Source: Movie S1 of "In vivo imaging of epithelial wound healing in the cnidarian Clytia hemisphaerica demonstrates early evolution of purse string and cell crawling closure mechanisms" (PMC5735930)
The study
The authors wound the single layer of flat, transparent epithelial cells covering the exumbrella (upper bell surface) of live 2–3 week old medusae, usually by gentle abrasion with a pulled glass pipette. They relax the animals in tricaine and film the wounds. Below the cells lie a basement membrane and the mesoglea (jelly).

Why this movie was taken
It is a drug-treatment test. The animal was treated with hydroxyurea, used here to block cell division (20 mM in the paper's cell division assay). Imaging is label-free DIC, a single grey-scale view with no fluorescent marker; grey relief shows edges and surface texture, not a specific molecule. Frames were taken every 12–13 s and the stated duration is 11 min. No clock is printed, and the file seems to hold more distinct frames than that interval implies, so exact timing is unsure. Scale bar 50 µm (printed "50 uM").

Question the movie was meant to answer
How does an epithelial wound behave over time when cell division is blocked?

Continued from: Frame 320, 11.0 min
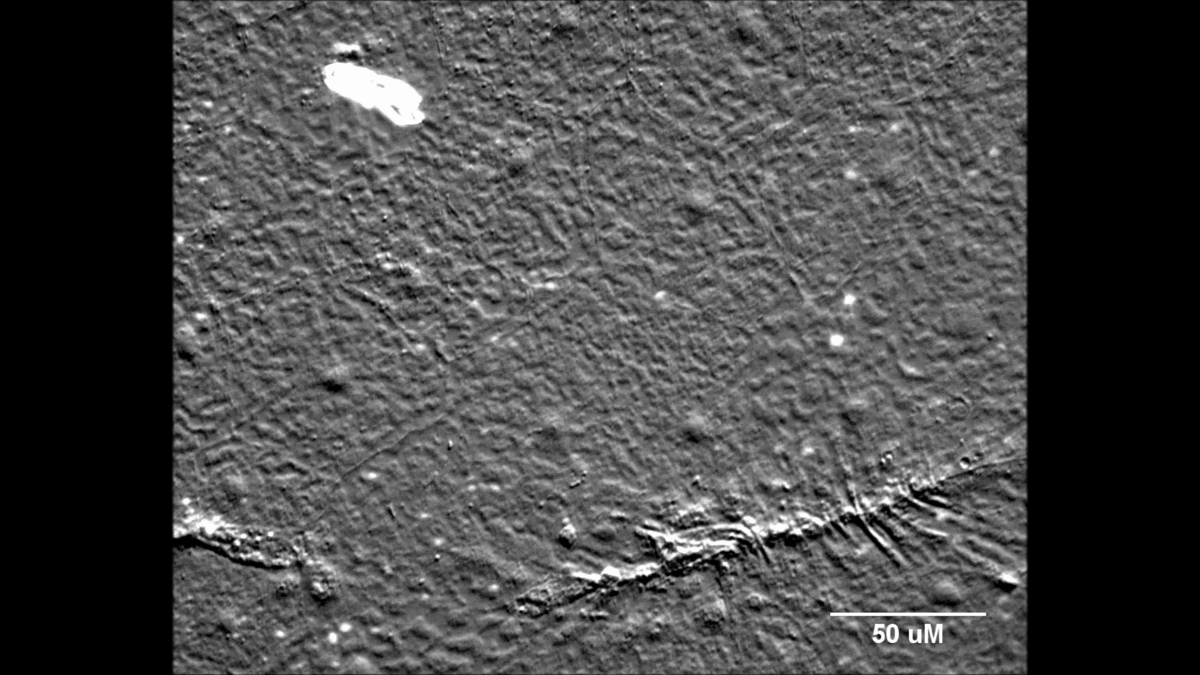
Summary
The exumbrella is a single layer of flat epithelial cells that seals the jelly from seawater, so a breach must be covered quickly. At 0.0 min the scratch had exposed an area about 130 µm long and 40 µm wide, probably bare basement membrane. Existing cells at both margins moved inward from the first seconds, while the whole sheet slid with the animal. Granules on the bare surface kept their spacing to within about 0.3 µm over the first two minutes while both long edges advanced past them, so the sheet moved and not the jelly. The margins converged at a nearly steady 4-6 µm per minute until about 5.6 min and then slowed: the gap was about 26 µm wide at 2.7 min, 14-15 µm at 5.0 min and 5-7 µm at 6.8 min. Thin fronts, probably lamellipodia, ran ahead of the thick lower edge and met the upper side at the narrow end by about 3.3-3.9 min, after which folds crossed that neck and joining spread along the wound. Epithelium 20-25 µm behind the margins converged by about 22 µm, roughly two thirds of the closure, and stopped as the gap disappeared. By 7.9-8.7 min a ridged seam ran where the gap had been, and it held to 11.0 min. The fronts favour crawling and the folds show strained tissue, but DIC cannot show whether an actin cable also contracted. Focus changes make the widths approximate; the timing is consistent, with 54 images at about 12 s.

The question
With hydroxyurea present, the epithelial wound narrowed progressively and was almost completely covered in about 8-9 min, without reopening. The frames at 0.0, 2.7, 5.0 and 8.7 min show this, and 11.0 min shows the join holding. The movie therefore answers clearly that closure proceeds under the drug, by movement and spreading of existing cells. It answers only partly how division matters: no divisions were recognisable, but DIC cannot confirm the block, and cells already past DNA synthesis may still divide. Minutes are also very short for new cells to contribute. In the same study's solvent-control movie, made for another drug, thin fronts roughly 25 µm apart met in about 6 min, so no gross slowing is apparent here, but the wounds differ and a modest effect cannot be excluded. A tiny slit at the blunt end remains possible.

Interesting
1. The sheet was drawn in well beyond the wound edge. By 3.3 min the upper edge had moved about 8 µm over the granules, tissue about 25 µm behind it 6-7 µm, and tissue about 80 µm behind it 4 µm. Small Clytia wounds are described as closing by stretching of marginal cells (PMC13329811), but these are about 50 µm across (PMC10620158), so cells in the next row probably moved too. I am fairly confident of the movement, less of whether those cells crawl or are pulled. Labelled nuclei, and laser cuts behind the margin, would tell.

2. Thin fronts met first at the narrow end, and folds across it followed by 3.9 min. In other Clytia wounds, meeting lamellipodia trigger contraction of an actin cable (PMC13329811), so contraction may start locally while the rest of the wound is still open. Confidence is moderate, because a focus change coincides with the folds. Live actin imaging, with and without a myosin inhibitor, would test this.

3. The seam stayed ridged and folded to 11.0 min, with granular material lying above it. Covering the gap may outpace smoothing, and the debris may have been squeezed out as the margins met. The persistence is fairly certain within this short recording, but its structure is not. Longer imaging with optical sections and junction markers would show whether cells overlap.

